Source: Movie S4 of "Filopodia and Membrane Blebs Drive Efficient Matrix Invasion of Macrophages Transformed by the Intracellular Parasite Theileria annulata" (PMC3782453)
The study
The authors use TaH12810 cells, bovine (Holstein) macrophages infected and transformed by the intracellular parasite Theileria annulata. They embed them in three-dimensional matrices (collagen, matrigel or a synthetic gel) and use time-lapse microscopy to study how they move and change shape.

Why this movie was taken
It is one of the long recordings used to describe the movement of individual cells inside matrigel. No drug treatment or fluorescent marker is mentioned for it. It is a single grey-scale transmitted-light view; it looks like phase contrast, but the caption does not name the optics. The printed clock runs from 0 to 1200 min (20 h). The caption gives 30 s intervals, but the file has 721 frames, only about 355 of them distinct, so the real spacing is unsure; use the printed clock. Scale bar 10 µm.

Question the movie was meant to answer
Do single infected cells move through matrigel over 20 h, and if so, how do their position, speed and shape change over time?

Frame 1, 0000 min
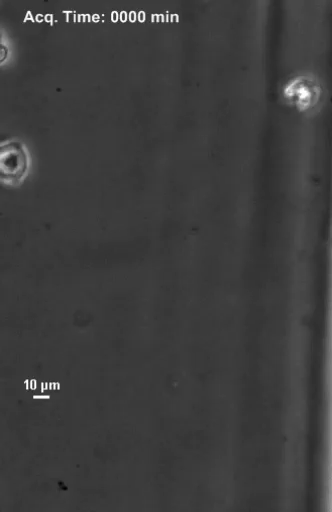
These macrophages carry *Theileria annulata*, whose schizont is known from other work to lie free in the host cytoplasm and bind host microtubules, so that it is shared out when the host divides. It also keeps host survival and proliferation signalling switched on and makes the cell invasive, partly through matrix metalloproteinases. Matrigel, a laminin- and collagen IV-rich basement-membrane gel, tests that invasiveness. Its mesh is much finer than a cell, so a cell must digest a path, push the gel aside with actin protrusions or pressure-driven blebs, or squeeze through weak spots. The recording asks whether single cells manage this over 20 h, and whether they travel steadily or in bursts.

At the start, three separate cells are visible, two of them cut off by the field edge, so each would have to move without a neighbour's help. The complete cell is compact, roughly 20 µm across, with bright, uneven lobes inside a fainter rounded outline. These may be blebs or folds of the cortex, though thickness or focus could give the same look. The larger cut-off cell is also rounded, and no cell shows a long protrusion or a clear front and rear. They look unpolarised, probably still settling after embedding, but one frame cannot tell whether they are moving.

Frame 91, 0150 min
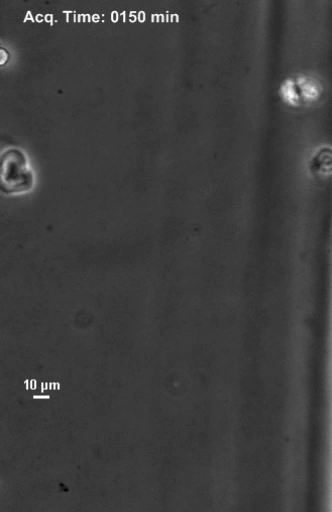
The macrophages are deforming actively but covering little ground, so their cortex is working without a lasting front and rear. The large cell cut off by the field edge slides out and back about every 20 min, its free end travelling roughly 10 µm each way, and it passes from rounded to flattened or angular as it goes. Changing actomyosin tension and local protrusion probably drive this cycle. A faint dark arc appears on whichever side the cell has just left, so it is probably the wall of a space in the gel, though an optical shadow is possible.

The bright compact body stays in place while its lobes rearrange. It opens into two rounded halves, most clearly at 70 min and again near 140 min, and closes each time, so it may be two apposed cells rather than one. Reversible lobing or blebbing could look the same, and no division is seen.

A fourth cell enters from the opposite edge between about 125 and 150 min, its visible margin advancing roughly 10 µm. That suggests some cells can translocate at about 0.4 µm/min, although spreading or protrusion could contribute while most of it is hidden.

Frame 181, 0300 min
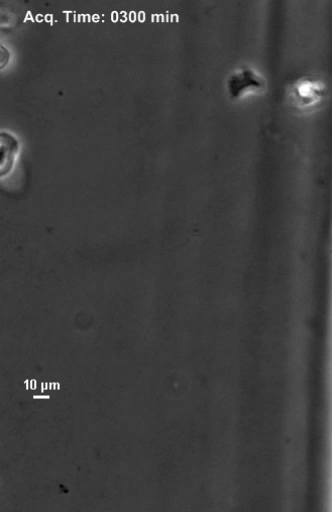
The fourth macrophage migrates as a single cell, confirming that its entry was true translocation. Its pace varies between about 0.35 and 0.7 µm/min. It first heads inward, curves up to pass close beside the bright body at 255–285 min, then turns away again, finishing about 60 µm from its entry. It is polarised for most of the way: dark, knobbly projections lead and a smoother, tapered rear follows, clearest at 170–225 min, before it becomes compact and crescent-shaped by 300 min. Actin-driven protrusion or blebbing in front and myosin contraction behind would explain this; in other *Theileria*-infected Holstein macrophages, ROCK-dependent blebs at the leading edge drive forward movement in matrigel (PMC2987823).

A faint wavy trace stays along its path after it leaves. It could be a tunnel wall, which would mean the cell digested or displaced the gel, or membrane shed from its rear.

The bright body still churns nearly in place, repeatedly resolving into two or more round lobes, so the gel near it does not block movement; the cells differ in polarity, anchorage or immediate surroundings. The large edge cell keeps shuttling about every 25 min, withdrawn at 250, back at 265 and withdrawn again by 300, which strengthens the idea that it sits in a space it has opened.

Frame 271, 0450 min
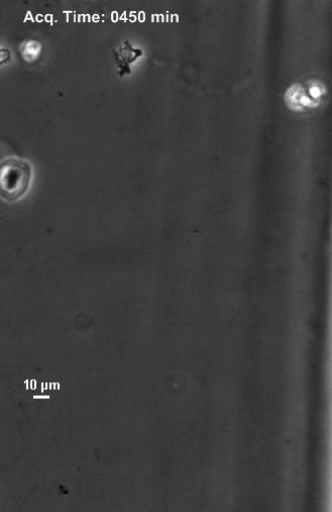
The fourth macrophage keeps migrating alone, covering about 75 µm at an average of 0.5 µm/min, but its pace is now uneven. It stretches out by 325 min, with a knobbly front and smooth, rounded rear, slows to about 0.3 µm/min at 350–400 min as prongs spread several ways, then recovers to about 0.7 µm/min. Competing protrusions probably stall it until one wins.

The faint trace appears exactly where its rear had lain, which favours a tunnel or shed membrane over optical shadow. The older stretch fades, so the gel may close or remnants disperse.

A second branched cell probes in from the top edge and leaves by 450 min; another enters near the small edge cell, then rounds up and almost stops. Branched shape thus accompanies travel. The large edge cell shuttles through its pocket.

The bright body resolves into two cleanly separated round bodies at 355, 370 and 385 min, closing up between them, as it briefly did earlier. It is therefore probably two apposed cells rather than one, and no division is seen.

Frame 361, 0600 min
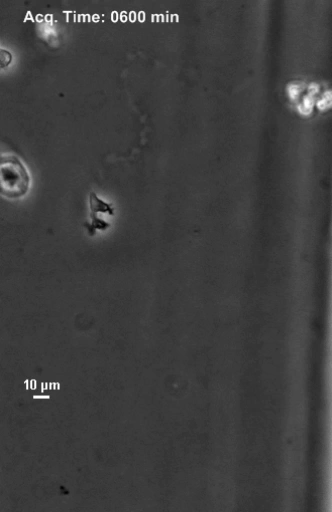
The migrating macrophage is in its fastest phase so far, covering about 115 µm at roughly 0.75 µm/min, so confinement in matrigel has not exhausted its motility. It turns away from its earlier course, runs at about 0.9 µm/min until 500 min, slows to 0.5–0.7 µm/min as it branches and turns sharply again, then speeds up after 570 min. Short, dark prongs keep leading while a smoother body follows. By 600 min two masses are joined by a thin waist, as if it were squeezing through a tight spot; one frame cannot exclude early division.

The trail reproduces each bend, becomes beaded and connects to the rear by a fine thread at 500–570 min. This favours retraction fibres or shed membrane, perhaps lining a tunnel.

The large edge cell exposes a smooth pocket at 525 min, then pushes lobes and a nub outward by 570 min, but stays put. The bright rounded cell near the top has a second, fainter round body against it at 520–545 min, then the two overlap and only one outline is seen; it drifts about 15 µm and probably changes depth. The bright pair shows three round bodies at 525 min and about four by 580–600 min, so it may be growing into a small cluster, though lobes could look the same.

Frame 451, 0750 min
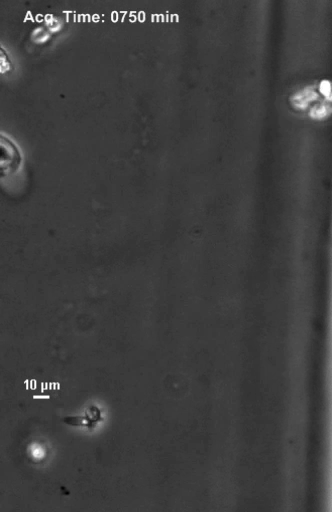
The migrating macrophage reaches its fastest pace yet, about 150 µm at roughly 1.0 µm/min, so it still has the adhesion turnover and contractility to move through matrigel alone. It starts near 1.1 µm/min, slows to about 0.4 at 640–660 min while it is stretched between arms pointing opposite ways, then compacts, veers, and runs at about 1.2 by 690–730 min. Competing fronts again seem to hold it until one gives way. The thin waist disappears without separation, favouring squeezing over division. A fading trail again marks its path.

A newcomer enters from the edge by 650 min, then becomes bright, round and slow. The migrant passes within about 25 µm and turns sharply away, a tapered process probably trailing. Contact repulsion is possible but no touch is visible, and it has turned spontaneously before.

The rounded cell near the top elongates at 725 min and shows two adjoining bodies by 750 min. It had a second body beside it at 520–545 min too, so this may be a pair coming into view side by side rather than a fresh division. The large edge cell leaves, refills and leaves its persistent pocket again, favouring a lasting cavity.

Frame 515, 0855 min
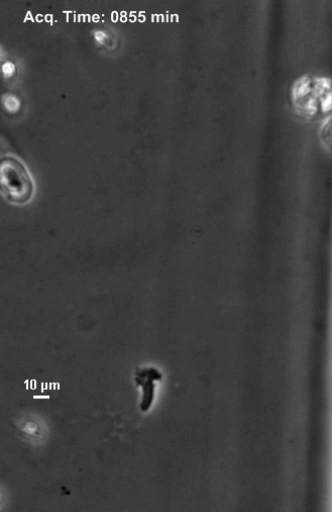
The migrating macrophage still travels alone but slows, covering about 65 µm at roughly 0.6 µm/min. It starts near 0.9 µm/min, drops to 0.5–0.6 at 765–800 min as several prongs compete and it turns, recovers to about 0.85 along a new course, then slows again. By 855 min a knobbly, branched front leads a smooth, rod-like rear, while beaded remnants mark its earlier turn. Repolarisation, rather than blocked motility, probably causes the slow phases.

The large edge cell alternately vacates and refills its pocket at least twice, even exposing the opposite end at 765 min; a lasting cavity now seems likely, with contractile shape changes driving the shuttling.

The two bodies near the top separate. One moves about 30 µm alone; the other may join the small edge cell, where two round bodies later stand 20 µm apart. Separation shows they were distinct cells, possibly daughters, but division was not resolved.

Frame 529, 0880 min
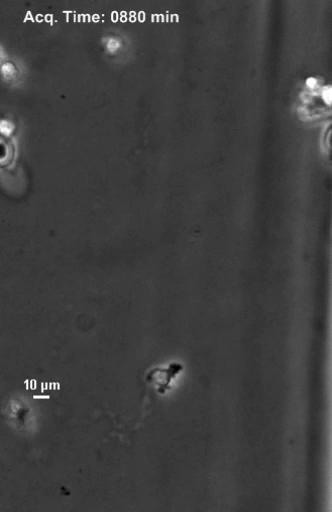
The migrating macrophage is repolarising, not stalling for good. Its front spreads into two opposing arms at 860 min, then one arm wins, and the body swings sideways while the rod-like rear is drawn in. By 880 min it is compact, with dark prongs on more than one side, after a net shift of about 12 µm (roughly 0.5 µm/min). This again fits competing protrusions, with myosin probably retracting the rear. A faint thread lies where that rear was and joins the beaded remnants.

The large edge cell withdraws by 870 min, and its smooth pocket stays open, supporting a lasting cavity. One of the two small round bodies moves about 14 µm and comes to lie against it; contact or overlap cannot be distinguished.

The rounded cell near the lower edge, probably the earlier newcomer, darkens, roughens and shifts about 12 µm, mainly after 870 min, suggesting that a slow, round phase is reversible. The bright lobed group rearranges every few minutes without dispersing, which favours blebbing or crowded cells over fragmentation by death.

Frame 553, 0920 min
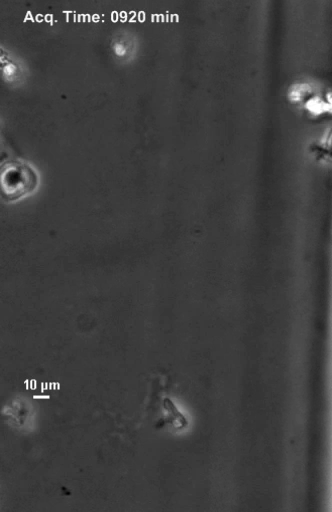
The migrating macrophage resolves its many-sided phase by turning sharply. The arm leading at 880 min is lost, prongs gather on the opposite side, and the body follows them back alongside its earlier trail. It creeps at about 0.4–0.5 µm/min while two prongs compete around 900–910 min, then moves at roughly 1.3 µm/min by 920 min, with a smooth rod behind. Retraction after one front wins would explain this burst. New remnants lie where the rear was, again favouring shed membrane or a tunnel.

The large edge cell moves about 20 µm into its pocket, mostly after 900 min, and bulges several micrometres past the former wall. The cavity therefore looks deformable, though pushing and digestion cannot be separated. The small body beside it is no longer visible, so their contact stays unresolved.

The roughened lower cell moves about 11 µm outward and returns, so its earlier shift now looks more like oscillation than resumed travel. Below the lobed group, a cut-off cell extends dark branches, probably beginning to probe the gel.

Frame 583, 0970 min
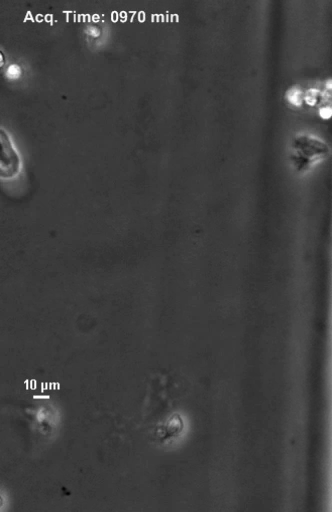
The migrating macrophage slows to about 0.2 µm/min, so its burst at 920 min did not last. It draws in the rod-like rear by 945 min, then becomes compact while its dark prongs swing round beneath it to the opposite flank. Its front probably keeps re-forming in new places before the body can follow.

Other cells are now polarising. The branched cell below the lobed group advances its front about 12 µm, mostly after 950 min. Its tapered rear appears by 970 min, showing real translocation with a fan of prongs leading. The roughened lower cell elongates, then shifts about 13–16 µm inward, fastest after 960 min, leaving a faint trace. That revises my oscillation reading: its slow phase does seem reversible. The small cell near the top drifts about 18 µm.

The large edge cell vacates its pocket by 945 min, refills it by 960 min and leaves again by 970 min, so it shuttles within about 10 min. The lobed group extrudes a pale, finger-like lobe at 960 min that is gone by 970 min, consistent with blebbing.

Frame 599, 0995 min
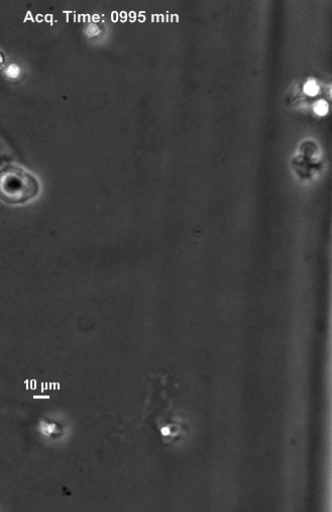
The migrating macrophage stays almost stationary, shifting less than about 5 µm in 25 min, so its slowdown now looks like a longer pause. By 980 min its prongs give way to a short rod with a bright knob; the body then contracts and is small and compact by 990 min, with a faint rim around the knob at 995. Rounding by cortical tension, with protrusions lost, is likely, but tilting into the gel could look the same and early death cannot be excluded.

The branched cell also reorients. Its tapered rear retracts and rounds up by 985 min while dark prongs gather below, away from the lobed group; two lobes result, without evidence of division. The roughened lower cell creeps on about 7–9 µm.

The large edge cell refills its pocket by 980 min, then bulges about 5 µm beyond its former wall by 995, so it is straining the gel. Whether the wall yields for good or springs back cannot be seen while the cell fills the space. The lobed group merges into one ruffled mass, then shows two bright spheres beside a pale lobe, so its cell number remains unclear.

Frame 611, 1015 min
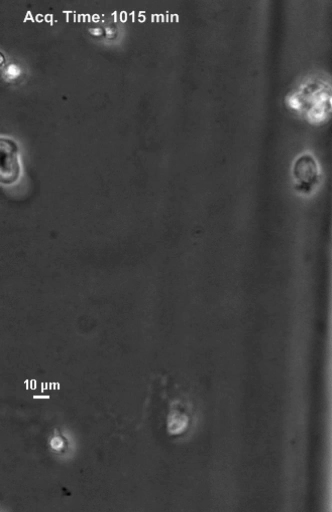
The migrating macrophage is ending its pause. The bright knob lengthens by 1000 min and merges with the rimmed part by 1005, and the cell becomes a broader, mottled body about 7–8 µm away by 1015. This reversal argues against early death and favours temporary rounding or tilting, but no clear front has formed.

The branched cell's two lobes fuse into one oval by 1005 min, so they were not daughters. Its dark prongs then gather at the end away from the lobed group, with only a small advance, suggesting that polarity is re-established before travel.

The roughened lower cell does the same faster: prongs appear on one side at 1005 min, then the body follows about 10 µm and rounds into a small sphere, leaving a thin process behind.

The large edge cell withdraws abruptly between 1010 and 1015 min. The wall it exposes lies only about 1 µm beyond where it stood at 975 min, so most of its bulge was elastic and the gel sprang back, with a small lasting gain. The lobed group keeps swapping spheres for ruffles. The cell near the top shows two adjoining bodies, either lobing or division.

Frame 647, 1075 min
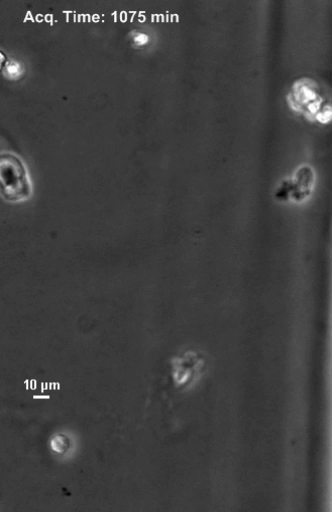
The migrating macrophage resumes travel, so its pause at 970–1015 min was reversible. It hardly moves until 1035 min, when a small rounded front joins a smooth rod behind. It then becomes irregular and many-lobed and advances at about 0.7 µm/min beside its beaded remnants, ending about 30 µm away. Faint material stays where it had paused, so trail and movement still go together.

The branched cell keeps its dark prongs working at one end for 40 min with little progress. After 1055 min one cluster swings sideways and reaches out about 9 µm, and the rounded rear follows partly. A dominant front probably now pulls against a contracting rear.

The cell near the top becomes a single oval and travels about 20 µm by 1045 min, then rounds and stops; its two bodies were therefore lobes, not daughters. The lower cell stays rounded in place, with a transient bud at 1055 min that is probably a bleb. The large edge cell completes two more withdraw-and-refill cycles within its pocket, whose wall returns to the same place each time.

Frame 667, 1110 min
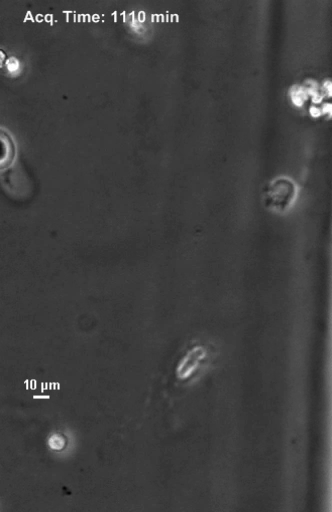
The branched macrophage completes a full step: its dark-pronged front holds while the rear is pulled up to it. The rear narrows by 1085 min, a waist forms at 1090, and by 1100 the rear has merged into a compact body about 12 µm from its start. The front edge gains only about 8 µm, so rear retraction, probably myosin-driven, supplies much of the movement. A faint strand stays where the rear had been, so this cell also leaves a trail. It then rounds, keeping short prongs in front.

The migrating macrophage slows again, to about 0.15–0.2 µm/min. It loses its many lobes and becomes a smooth rod with a faint ruffled end away from its beaded trail, suggesting retained polarity but weak traction.

The large edge cell rounds at one end of its pocket, exposing the other, then shuttles back by 1105 min. The cell near the top compacts until 1090 min, then spreads and shifts about 8 µm, so its rounding was temporary, though a depth change may contribute. The lower rounded cell stays put.

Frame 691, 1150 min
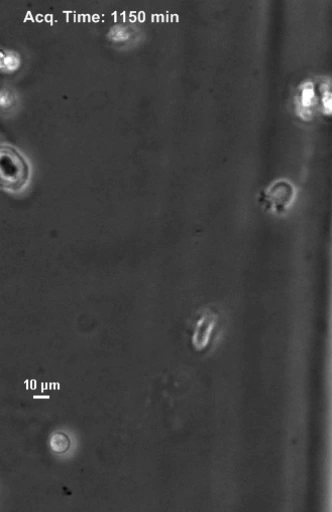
The migrating macrophage regains traction, moving about 20 µm further from its beaded trail. It creeps until 1120 min, then averages roughly 0.6 µm/min. A bright knob forms near its front by 1130 and stays almost fixed in the gel while a new lobe pushes beyond it and the rear is drawn up, restoring a smooth rod by 1150. Forward flow of cell contents through a gripping point or constriction, with rear contraction, probably drives this step.

The branched cell stalls: its prongs keep reshaping and reach only about 3 µm further, while its rounded rear does not follow. Active protrusion alone is thus not enough for travel.

The large edge cell slides back into its pocket mainly after 1140 min. A small round cell appears above it, perhaps the one lost earlier. The cell near the top elongates and shifts about 11 µm after 1135. Around the lobed group, a thin curved rim shifts from upper to lateral margin, then vanishes, suggesting a large bleb or ruffle. The lower rounded cell stays put.

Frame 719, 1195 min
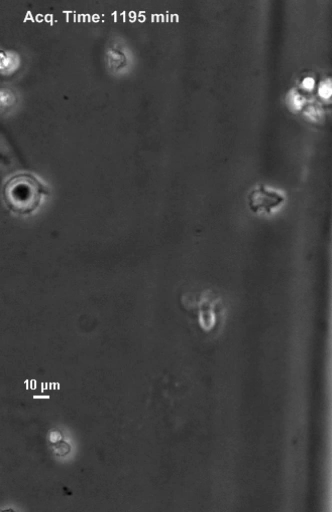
The branched macrophage resumes travel: its front gains traction before its rear lets go. Dark prongs creep forward while the rounded rear holds until about 1170 min. The cell then elongates, and the rear tapers and shortens, so both ends finish roughly 6 µm further on. Its stall was therefore temporary, with rear release, probably myosin-driven, completing the step.

The large edge cell jumps about 12 µm by 1160 min, rounds up, then creeps further as a pointed nub forms. A straight-walled space stays open behind it, strengthening the cavity or tunnel reading. Rounding before mitosis is possible, but no division is visible.

The migrating macrophage draws its rear up about 11 µm, mainly before 1170 min, then spreads faint, competing lobes in front and slows. The top cell compacts, then spreads and moves about 12 µm after 1180 min. The lower rounded cell tightens abruptly at 1160 min from about 12 µm to a smaller, brighter sphere, then forms unequal paired bodies at 1180, one at 1185 and two again at 1195. The reversal favours contraction and blebbing, but the tightening also suits mitotic rounding, so division stays open. After 20 h, single cells still alternate between stepping and reorganising.

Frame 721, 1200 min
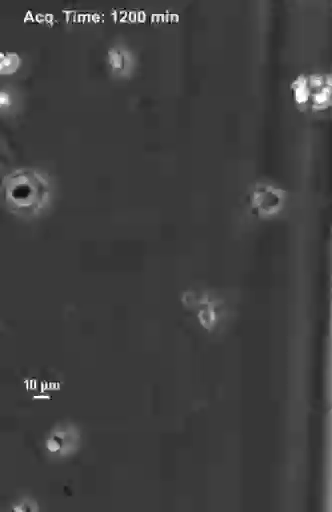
The macrophages remain active at 20 h, but none of the tracked migrants takes a clear step in these last 5 min. The branched cell holds its place with dark projections still on the side away from its former rear. The migrating cell keeps its short rod and competing faint lobes, and the top cell also stays put. Heavy compression in this frame hides fine prongs, so apparent rounding or a lost taper cannot be read as retraction.

The lobed group rearranges again and its lower pale lobe is no longer distinct, consistent with continued blebbing or jostling cells. In the lower rounded cell, the bright body shifts about 5 µm around its dimmer partner, which fits a mobile bleb but does not exclude two cells. The large edge cell stays round without dividing. Another cell exposes more of itself at the lower edge, either by moving in or by protruding.

Overall, single cells do travel through matrigel, but intermittently: polarised runs alternate with reorganisation in place.

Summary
*Theileria*-infected macrophages travel singly through matrigel by repeatedly building a front, drawing up the rear and choosing a new front. At 0 min the visible cells were unpolarised. A fourth entered by 150 min and became the main migrant, with knobbly prongs leading a smooth body. It averaged about 0.55 µm/min to 450 min and 1.0 µm/min by 600–750 min, reaching about 1.2 at 690–730 and again briefly near 920 min. It slowed to about 0.2 µm/min after 925, hardly moved at 970–995, then moved again in steps. Slow phases often came with competing prongs, compaction or turning, as expected if actin-driven protrusion, or blebbing, must settle on one front before myosin retracts the rear. Neither molecule was imaged here; in the companion Lifeact recording (Movie S12) actin is concentrated in a similar spiky front.

Other cells behaved differently. The branched cell below the lobed group began translocating around 950 min and stepped again by 1110 and 1195 min. The large edge cell shuttled within a pocket before moving further out at about 1160 min. The lobed group churned in place, resolving into two round bodies early and about four by 600 min. It is probably a small cluster: in Movie S2 similar bright pairs grow to three or more round cells without dispersing. No division was proven here.

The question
Yes: single infected cells move through matrigel, intermittently and with frequent turns. The main migrant's summed path is roughly 600–650 µm in about 17.5 h, averaging about 0.6 µm/min. At 600 min it is branched, at 920 min it has a rod-like rear about 130 µm away, at 1075 min it is many-lobed, and at 1200 min it has moved again. Elongated, pronged shapes usually accompany travel, while compact shapes usually accompany pauses.

The movie answers this clearly for movement and shape, but only partly for speed: one focal plane misses depth, the clock advances in 5 min steps so briefer events are lost, and only one cell was followed for most of the recording. Without uninfected controls, it cannot attribute motility to the parasite.

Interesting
1. The migrant leaves a beaded trail that follows its bends, as at 600 and 920 min. It is thinner than the cell and unlike the smooth, wide pocket of the edge cell, which favours shed membrane or retraction fibres over an open tunnel. I am confident that the cell leaves it, but not of its nature. A membrane dye with fluorescent matrigel would distinguish these; protease inhibitors would test digestion.

2. The large edge cell leaves and refills its pocket, about every 20–25 min early on and with stays of up to 45 min later. The wall holds its place to within about 1 µm for 900 min, then shifts outward about 1 µm after some of the long pushes, near 3 µm in all, although the cell bulges about 5 µm past it. The gel therefore looks mostly elastic, yielding a little; whether by pushing or digestion is unknown. In Movie S2 cells shuttle in similar smooth-walled tubes. Fluorescent beads in the gel and quenched collagen IV, with myosin or protease inhibition, would separate the two.

3. Cells in the same gel differ and switch state: the migrant pauses reversibly while the branched cell starts moving. Switching is well supported, its cause is not. It might reflect local gel, adhesion, cell cycle or schizont position. Tracking labelled actin, myosin, schizont and cell-cycle reporters in three dimensions could test this, with buparvaquone-treated cells testing dependence on the parasite.

